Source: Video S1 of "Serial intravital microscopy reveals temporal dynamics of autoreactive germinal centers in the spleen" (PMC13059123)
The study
The authors glue a glass-covered titanium window over the spleen of living mice and use two-photon microscopy, under anaesthesia, to image the same spleen areas repeatedly over about two weeks.

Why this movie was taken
It is a technical test of imaging stability before cell tracking. It shows splenic red pulp in a CD8a-cre;tdTomato reporter mouse, in which CD8 T cells express tdTomato (most likely the red channel). Blue is most likely second-harmonic signal from collagen. Green is not explained in the available text; it may be tissue autofluorescence or transferred CFSE-labelled B cells. The same recording is shown twice: left without, right with digital 3D drift correction (normally computed from the collagen signal). The white circle in each panel is not explained. A 3D stack was recorded over time (3 µm z-steps in the methods); the printed clock runs 00:00 to 25:00 (min), about 20 s per frame if evenly spaced. Scale bar 50 µm.

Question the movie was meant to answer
How stable is the imaged field over the recording, and how do the uncorrected and corrected versions compare?

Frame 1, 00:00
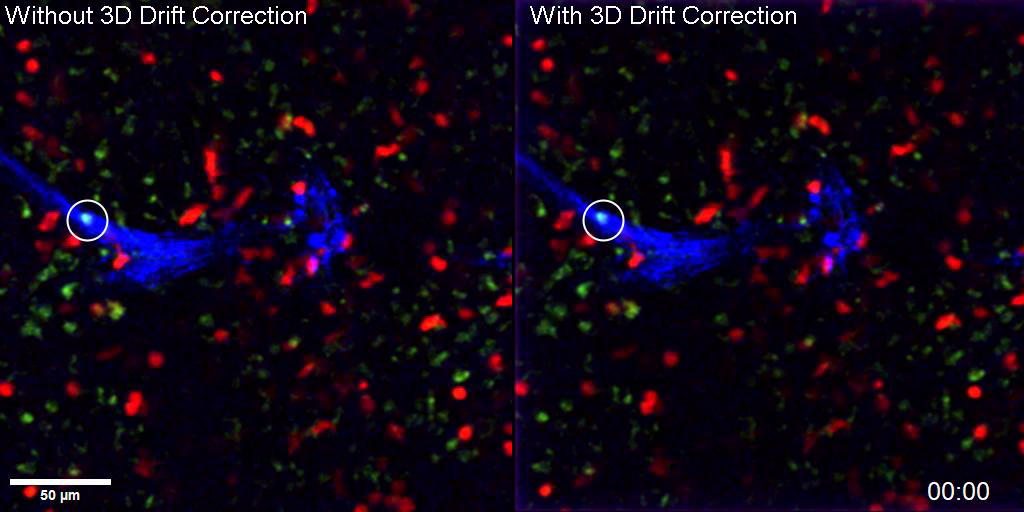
The spleen's red pulp filters blood: in mice, much of the blood percolates through macrophage-rich cords of reticular tissue before re-entering venous sinuses, and lymphocytes both ride this flow and crawl through the mesh. Here tdTomato most likely marks CD8 T cells, which lie scattered singly or in small groups, each roughly 10 µm across. Some are round and others elongated, as crawling or squeezed cells would be, but one frame cannot show which are moving.

Collagen, seen by second-harmonic signal, forms a strand that fans into a fibrous sheet with a looser patch beside it, probably part of a trabecula, the spleen's supporting framework. The small, irregular bodies in the unexplained channel look more like autofluorescent macrophages than round, CFSE-labelled B cells, though this is a guess.

Collagen should barely remodel in 25 minutes, so it serves as the internal reference. If it shifts, the whole tissue has moved, through breathing, heartbeat, gut movement or slow relaxation of the organ; T cells that move relative to it are migrating or carried by blood. The circled bright spot on the strand probably serves as a landmark. At 00:00 it sits inside the circle in both versions, with matching surroundings: this is the starting position against which drift will be judged.

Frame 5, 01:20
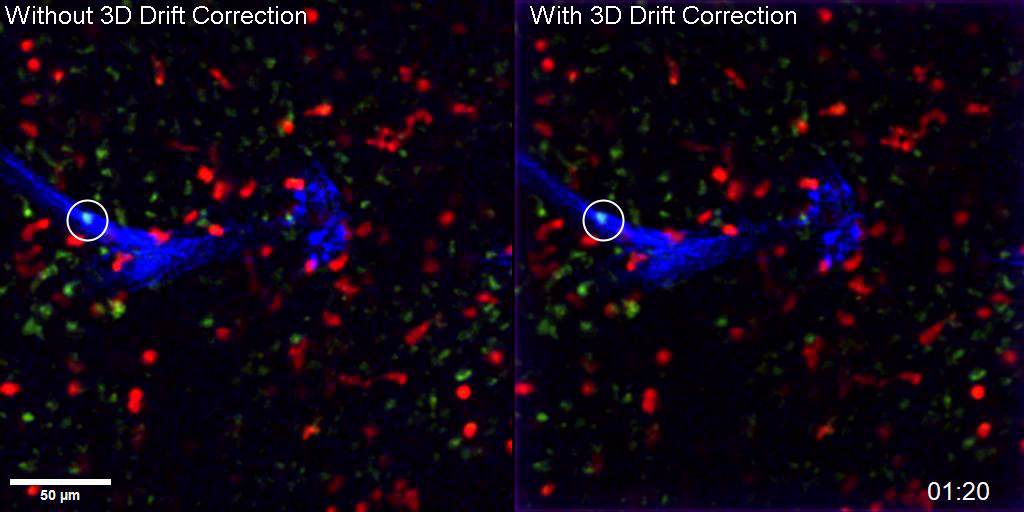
CD8 T cells are actively migrating through a tissue that holds still. The collagen and the circled spot keep their positions, and both versions look nearly alike, so there is little lateral drift to correct yet. Any slight change in fibre texture could be a small depth shift.

Against that framework, an elongated T-cell signal just off the sheet's tip resolves into two cells: one stays behind, while the other slides about 15 µm onto the sheet's upper margin in 80 s (roughly 11 µm/min), a hint that collagen edges can serve as routes. Outside the loose patch, another T cell crawls about 13 µm toward its lower edge (roughly 10 µm/min), changing shape as it goes. Farther out beyond the patch, an elongated T-cell signal becomes a branched shape, as if pushing protrusions through the cords, though overlapping cells could look the same. This gradual travel and reshaping suggests amoeboid crawling driven by actin rather than free blood flow. Several rounder T cells barely move, so they are probably pausing or adherent. Cells that fade or appear may be crossing the imaged depth.

The small autofluorescent bodies mostly stay put, which favours resident macrophages over crawling B cells.

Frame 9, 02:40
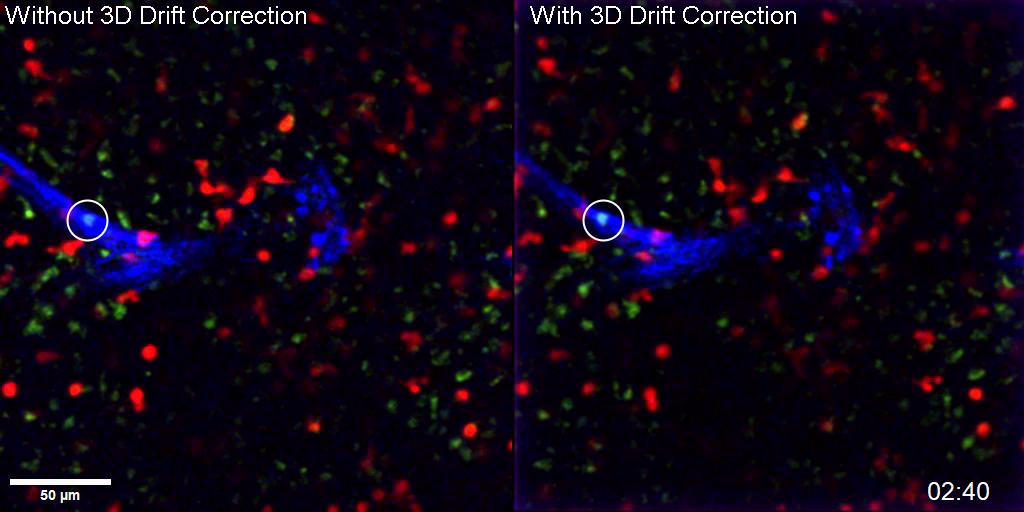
CD8 T cells near the collagen sheet are switching from pausing to crawling, while their framework stays in place. At the tip of the sheet, one T cell holds still for about 40 s, stretches, then leaves the collagen, covering about 9 µm in the next 40 s (roughly 14 µm/min). Another crawls away from the loose patch at about 9 µm/min, toward neighbours that elongate and bend until several almost touch. They may be following the same reticular strands or vessel edge; the images cannot show signalling between them. Rounder T cells farther below the sheet remain parked, so whole-tissue motion cannot explain this travel.

The branched signal noted earlier has come apart into separate bodies, so it was more likely several neighbouring T cells than one branched cell.

The circled landmark stays centred to within 1–2 µm in both versions, so lateral drift is still minimal. It has, however, dimmed to about 60% of its starting brightness without correction, against almost 90% with it, so the uncorrected view is beginning to slip in depth. Depth could also help explain why one T cell on the sheet fades.

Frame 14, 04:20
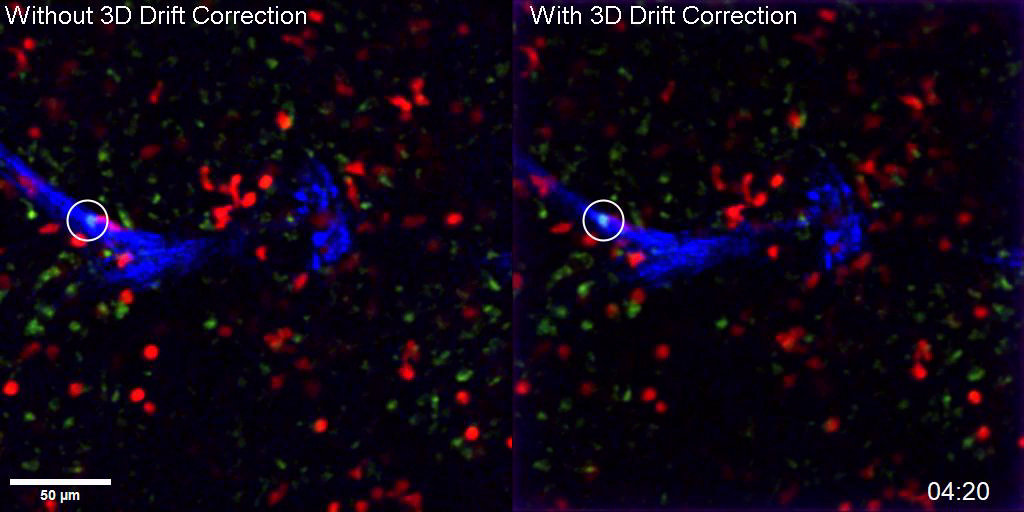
CD8 T cells keep using the edges of the collagen framework as routes. One T cell on the upper margin of the sheet, probably the one that arrived there by 01:20, stretches and crawls up the strand to the circled landmark, covering about 20 µm in 100 s (roughly 12 µm/min). Another elongated T cell appears to creep along the outer border of the loose patch, its long axis parallel to it. This fits contact guidance, with the cells probably gripping fibres or the reticular cells that sheathe them, though a path just above or below the collagen would look similar.

Between sheet and patch, the neighbouring T cells merge into a clump, then open into a branched outline as one cell rounds up beside it. This reshuffling supports several jostling cells rather than one branched cell, but shows no sustained contact.

Round T cells below stay parked. The landmark shifts by only about 1 µm in this interval without correction, but it is down to roughly half its starting brightness, while correction keeps about three-quarters: the uncorrected view is moving slowly to another depth.

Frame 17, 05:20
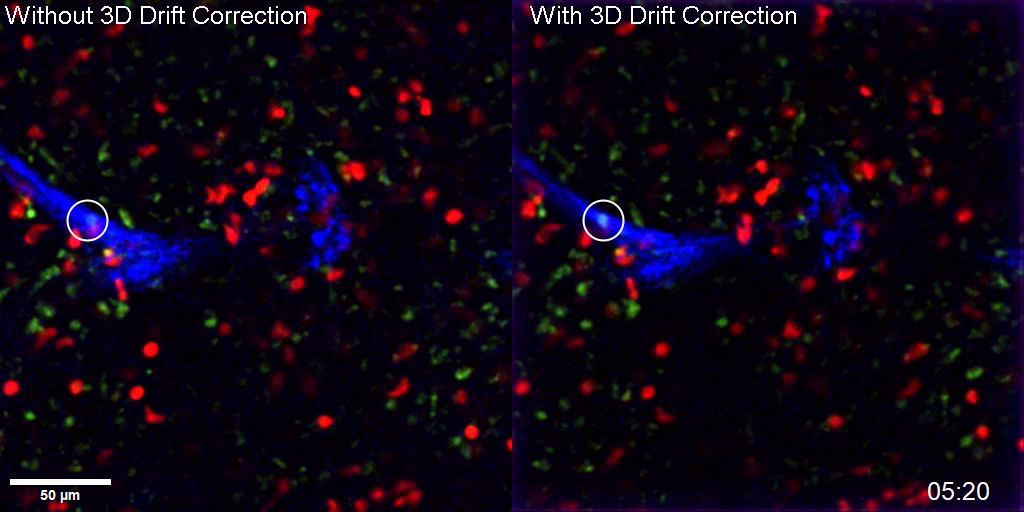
CD8 T cells keep stopping, turning and reshaping against a still framework. The one that climbed the strand to the circled landmark does not continue along it. It rounds up there, then its dimming signal slips about 8 µm across the strand toward the opposite margin in 40 s. It is probably passing behind or between the collagen bundles, so contact guidance looks brief here.

Below the sheet, a rounded T cell stretches toward the collagen. Inside the sheet, another creeps about 6 µm until it overlaps a stationary autofluorescent body, which could be a brush against a macrophage or simply two depths superimposed.

The clump between sheet and patch opens into at least four T cells. Two converge into a dumbbell shape, while another moves about 8 µm toward the sheet's tip, so these contacts last under a minute or so.

Farther below, one parked T cell elongates and shifts about 5 µm while its close neighbours stay put, so it was pausing rather than fixed. Without correction the landmark now lies about 3 µm from its starting place and has faded to about 40% of its brightness, against roughly two-thirds with correction, so depth drift is growing while lateral drift stays small.

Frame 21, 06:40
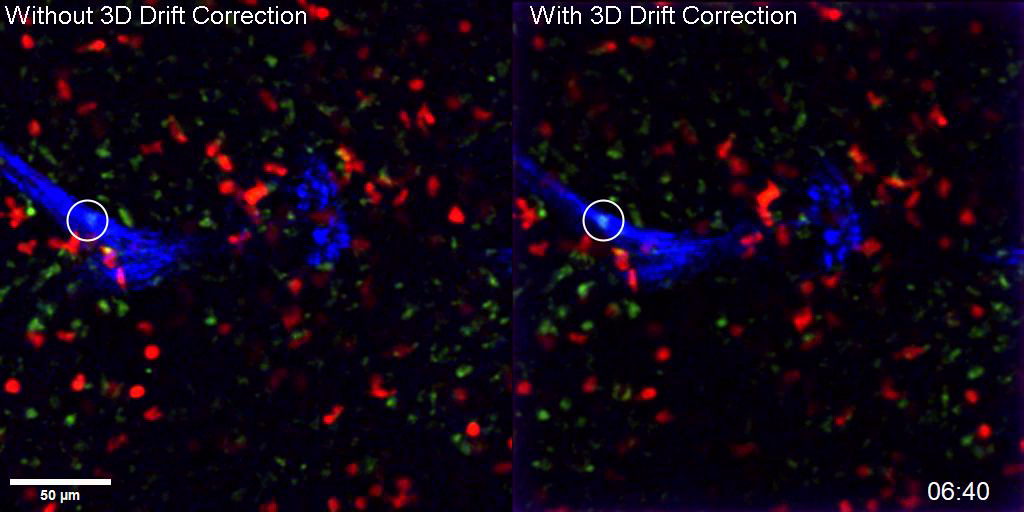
CD8 T cells keep crowding into, and leaving, the space between collagen sheet and patch, and here they build a clump rather than breaking one up. One T cell comes down onto the dumbbell pair while another stretches into a thin rod and slides about 18 µm into them over 80 s (roughly 13 µm/min). The cluster stays joined for at least the last 40 s, so some contacts outlast my earlier "under a minute". A shared reticular track or bottleneck could gather them, but stacked depths could mimic contact.

Traffic also flows outward. A T cell emerges from the patch's outer edge, moving about 7 µm away, and another above it crawls about 15 µm, ending thin and overlapping an autofluorescent body, possibly squeezing past a macrophage.

Parked T cells and the landmark hold within about 1–2 µm in both versions. Several T cells differ in brightness between versions although collagen aligns laterally, so the correction is probably acting mostly in depth.

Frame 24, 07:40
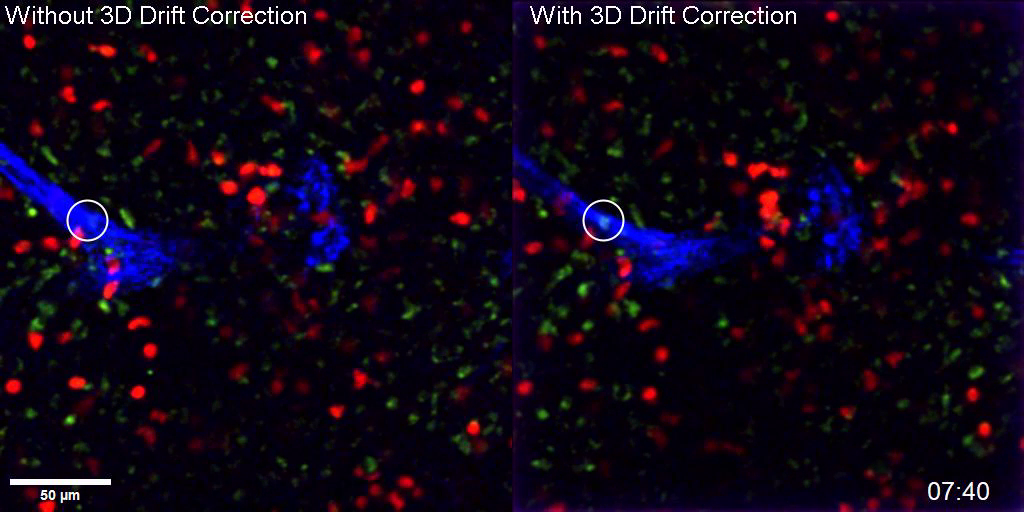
CD8 T cells are loosening one clump and joining new neighbours, so their contacts look brief. Between sheet and patch, one T cell leaves its dumbbell partner and crawls about 12 µm in a minute to press against the next cell, while another thins into a rod and follows about 15 µm, over half of it in the first 20 s. The bright branched T cell rounds up in place, probably pausing.

Inside the sheet, the T cell overlapping the autofluorescent body slides off it while that body stays put, consistent with a passing brush against a resident macrophage. Its neighbour bends, then slips about 8 µm out through the sheet's lower margin.

Depth drift is now clearer. Without correction the landmark dims and the fibres of strand and patch change texture; with correction both hold. The clump opens in the uncorrected view but remains a tight chain in the corrected one, so its apparent break-up partly reflects depth. Parked T cells show lateral drift still within 1–2 µm.

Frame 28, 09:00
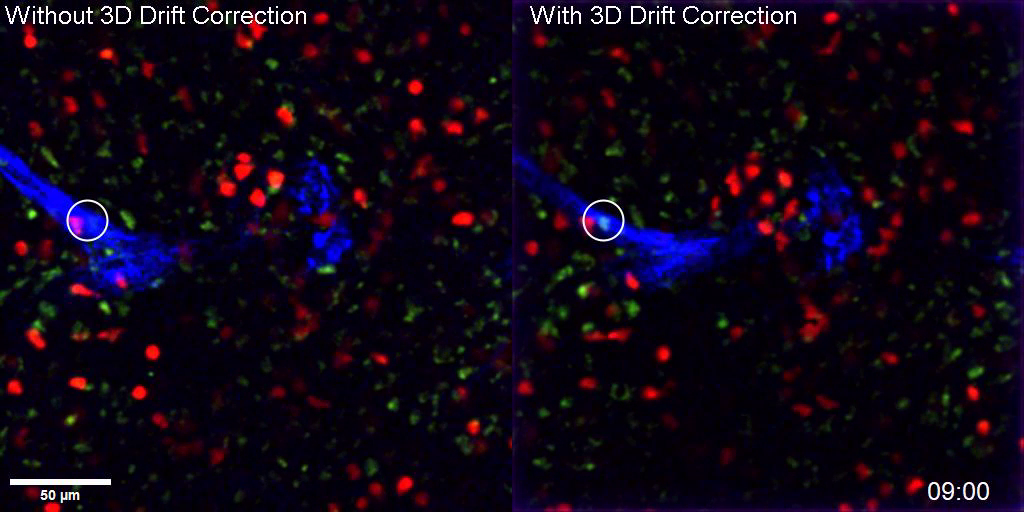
CD8 T cells disperse from the crowd between collagen sheet and patch, showing that it was loose traffic rather than a stable cluster. The drift-corrected view, which still showed a tight chain at 07:40, now opens too, so depth change alone cannot explain the break-up. The dense knot holds for about 40 s, then splits into separate T cells in the next 40 s, while the nearby dumbbell pair separates. One T cell stays almost still throughout, so the others are leaving individually rather than being swept away.

Along the sheet's upper margin, a thin T cell slides about 10 µm off an autofluorescent body that stays put, another probable brush past a macrophage. Below the sheet, another stretches and crawls about 13 µm, while parked T cells barely move. Dimmer T cells below the patch draw together, though they may lie at different depths.

The landmark is lost without correction, where a T-cell signal now overlaps its site, but stays bright with correction. The uncorrected field has slid sideways by only about 2–3 µm since the start, so the loss is mainly a change of depth.

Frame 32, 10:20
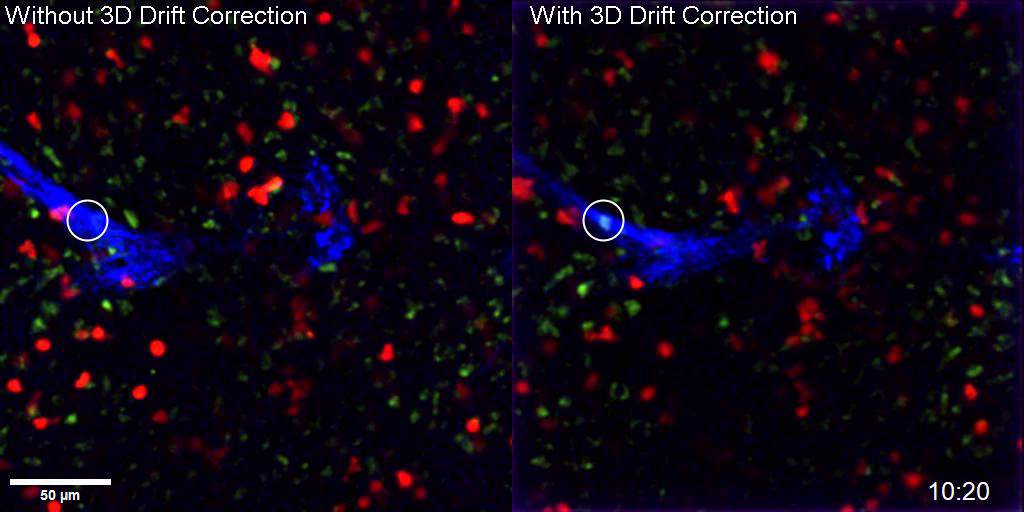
CD8 T cells keep thinning out of the crowd between collagen sheet and patch. In the corrected view about eight separate cells fall to roughly four signals: some merge, others dim, probably by crawling to another depth. At the sheet's tip, one T cell works about 11 µm down past the margin over 80 s, while its neighbour follows a similar course and fades.

The collagen borders still carry traffic. An elongated T cell slides about 12 µm along the patch's outer edge in the last minute, its long axis parallel to the border, which strengthens the case for contact guidance. The T cell that overlapped the landmark's site crawls 8–12 µm away along the strand in both versions, so this is true migration.

Near the top of the field, clustered T cells shift together by about 9 µm, perhaps sharing a channel. Most parked T cells stay within about 2 µm. The landmark remains lost without correction but bright with it, again indicating depth drift.

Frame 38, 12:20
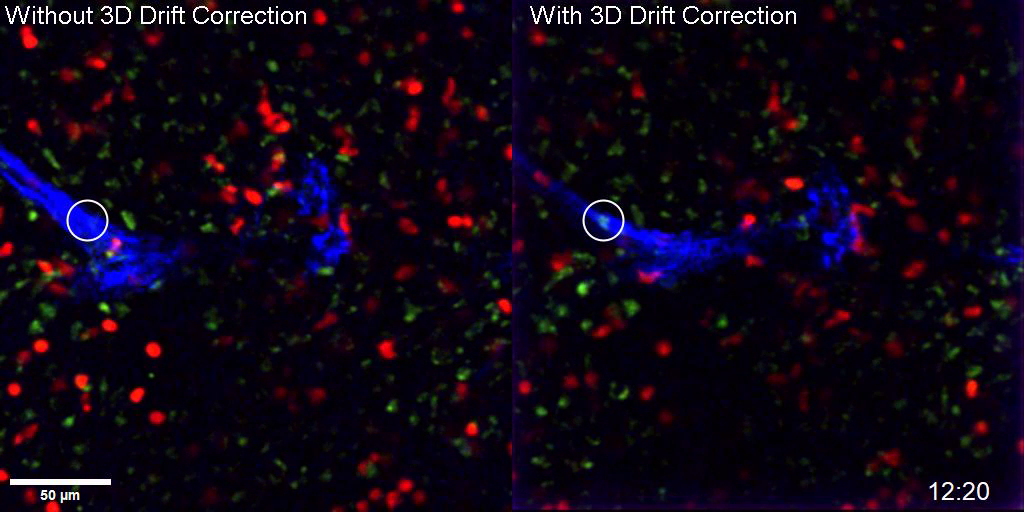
CD8 T cells are streaming toward the collagen framework along shared routes. The T cell leaving the landmark's site keeps climbing the strand, about 19 µm in 80 s (roughly 14 µm/min), thinning as it goes. Its uncorrected signal then fades while a T cell remains visible on the strand with correction. This makes contact guidance more sustained than I judged at 05:20.

Near the top of the field, clustered T cells string out and advance about 19 µm toward the collagen in 80 s, supporting a shared channel. Another stretches, bends into a V and crawls about 26 µm to the crowd between sheet and patch, the fastest run so far at roughly 20 µm/min. In the corrected view, T cells approach the patch's outer border and line up along it, while the group below the patch disperses.

Parked T cells stay within about 2 µm. At the sheet's lower margin, one T-cell signal fades only without correction, so depth drift probably hides it. The landmark remains visible with correction, though dimmer by 12:20.

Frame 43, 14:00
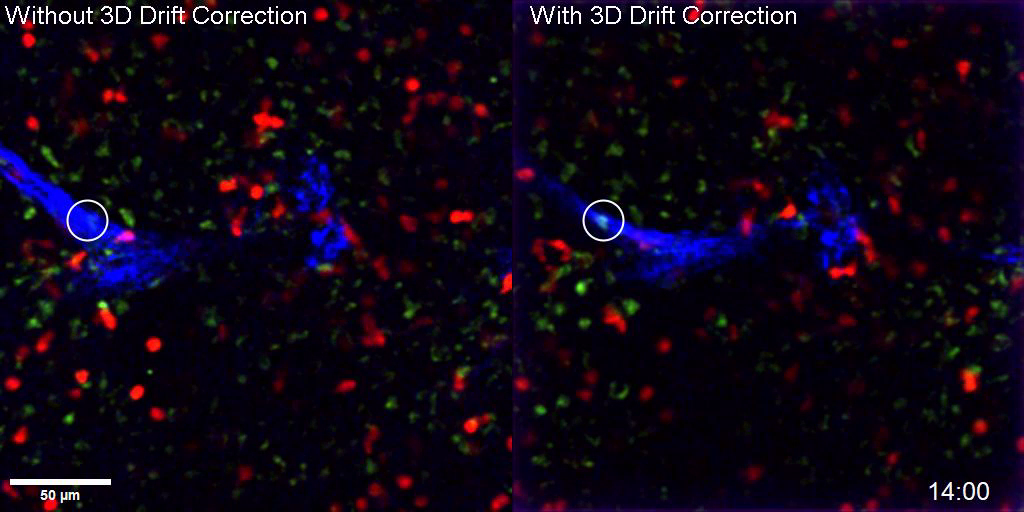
CD8 T cells are wrapping around the collagen patch and stalling at other points, so the shared streams seen at 12:20 work in stop-and-go fashion. With correction, one T cell slides down the patch's outer border and, by 14:00, lies along its lower edge, about 15 µm in 100 s (roughly 9 µm/min). Its long axis turns as the border curves, which is further support for contact guidance.

A T cell between sheet and patch bends and stretches almost in place for about a minute, then speeds up toward the thin collagen bridging the two. The strand climber gains only about 8 µm before rounding up, and the file near the top of the field bunches into a branched clump. Below the strand, T-cell signals form an arch, perhaps around a sinus or macrophage.

Parked T cells shift by only 1–2 µm. The corrected landmark brightens again, so its earlier dimming was a fluctuation; without correction, only a faint spot returns, and a depth offset remains.

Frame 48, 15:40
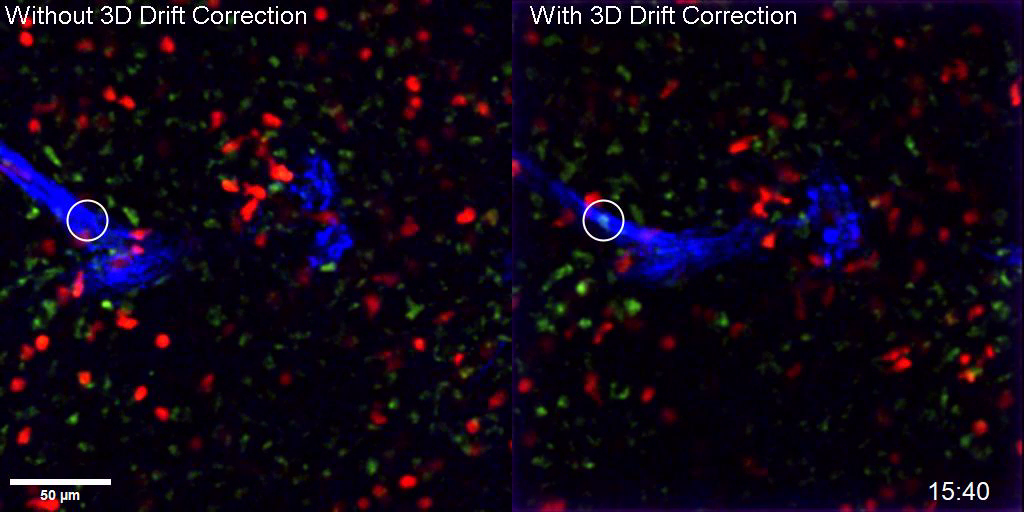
CD8 T cells break up the clump near the top of the field and feed into the crowd between collagen sheet and patch. It holds for about 20 s, then strings out: one T cell barely moves, while others pull away toward the collagen. One elongates and covers roughly 20 µm in 80 s in both versions, so this is true migration.

Within the crowd, another T cell stretches into a rod, moves about 10 µm up against a parked neighbour and stays joined for at least 40 s, perhaps delayed at a junction in the reticular mesh.

With correction, the arch below the strand also comes apart, weakening my sinus-or-macrophage idea. One of its T cells apparently crosses the strand beside the landmark to the opposite margin. The T cells lining the patch dim and scatter, so their border-following is temporary.

Most parked T cells shift 1–2 µm, one about 4 µm. The landmark stays bright only with correction, so the depth offset persists.

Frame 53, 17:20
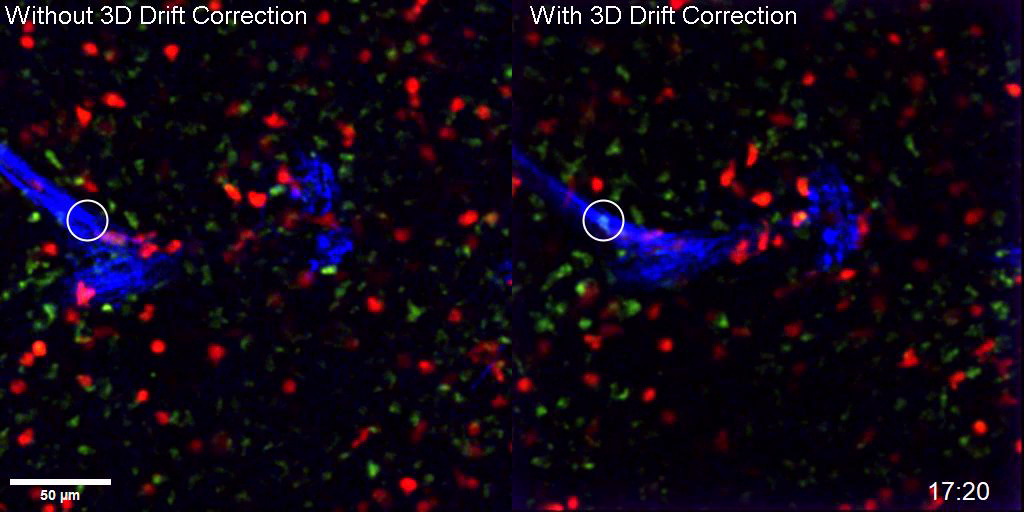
CD8 T cells are using the collagen framework again, now mostly moving along it toward the gap between sheet and patch. Without correction, a T cell passes through the landmark's site and follows the strand toward the sheet, about 15 µm in 100 s (roughly 9 µm/min). Ahead of it, a T cell on the sheet's upper margin slides about 18 µm toward the tip. Since others climbed this route earlier, the fibres probably provide a track without setting a direction.

In the corrected view, the crowd spreads into separate T cells, with several strung along the sheet's tip and bridge. T cells also line the patch's outer border again, so their scattering at 15:40 was only a lull.

Below the sheet, a compact clump splits into about three T cells within 40 s. Another T cell appears to creep through the sheet and join one at its lower margin, though depth overlap could mimic contact.

Most parked T cells shift 1–2 µm, a couple about 4 µm. The landmark remains bright only with correction, so the depth offset persists.

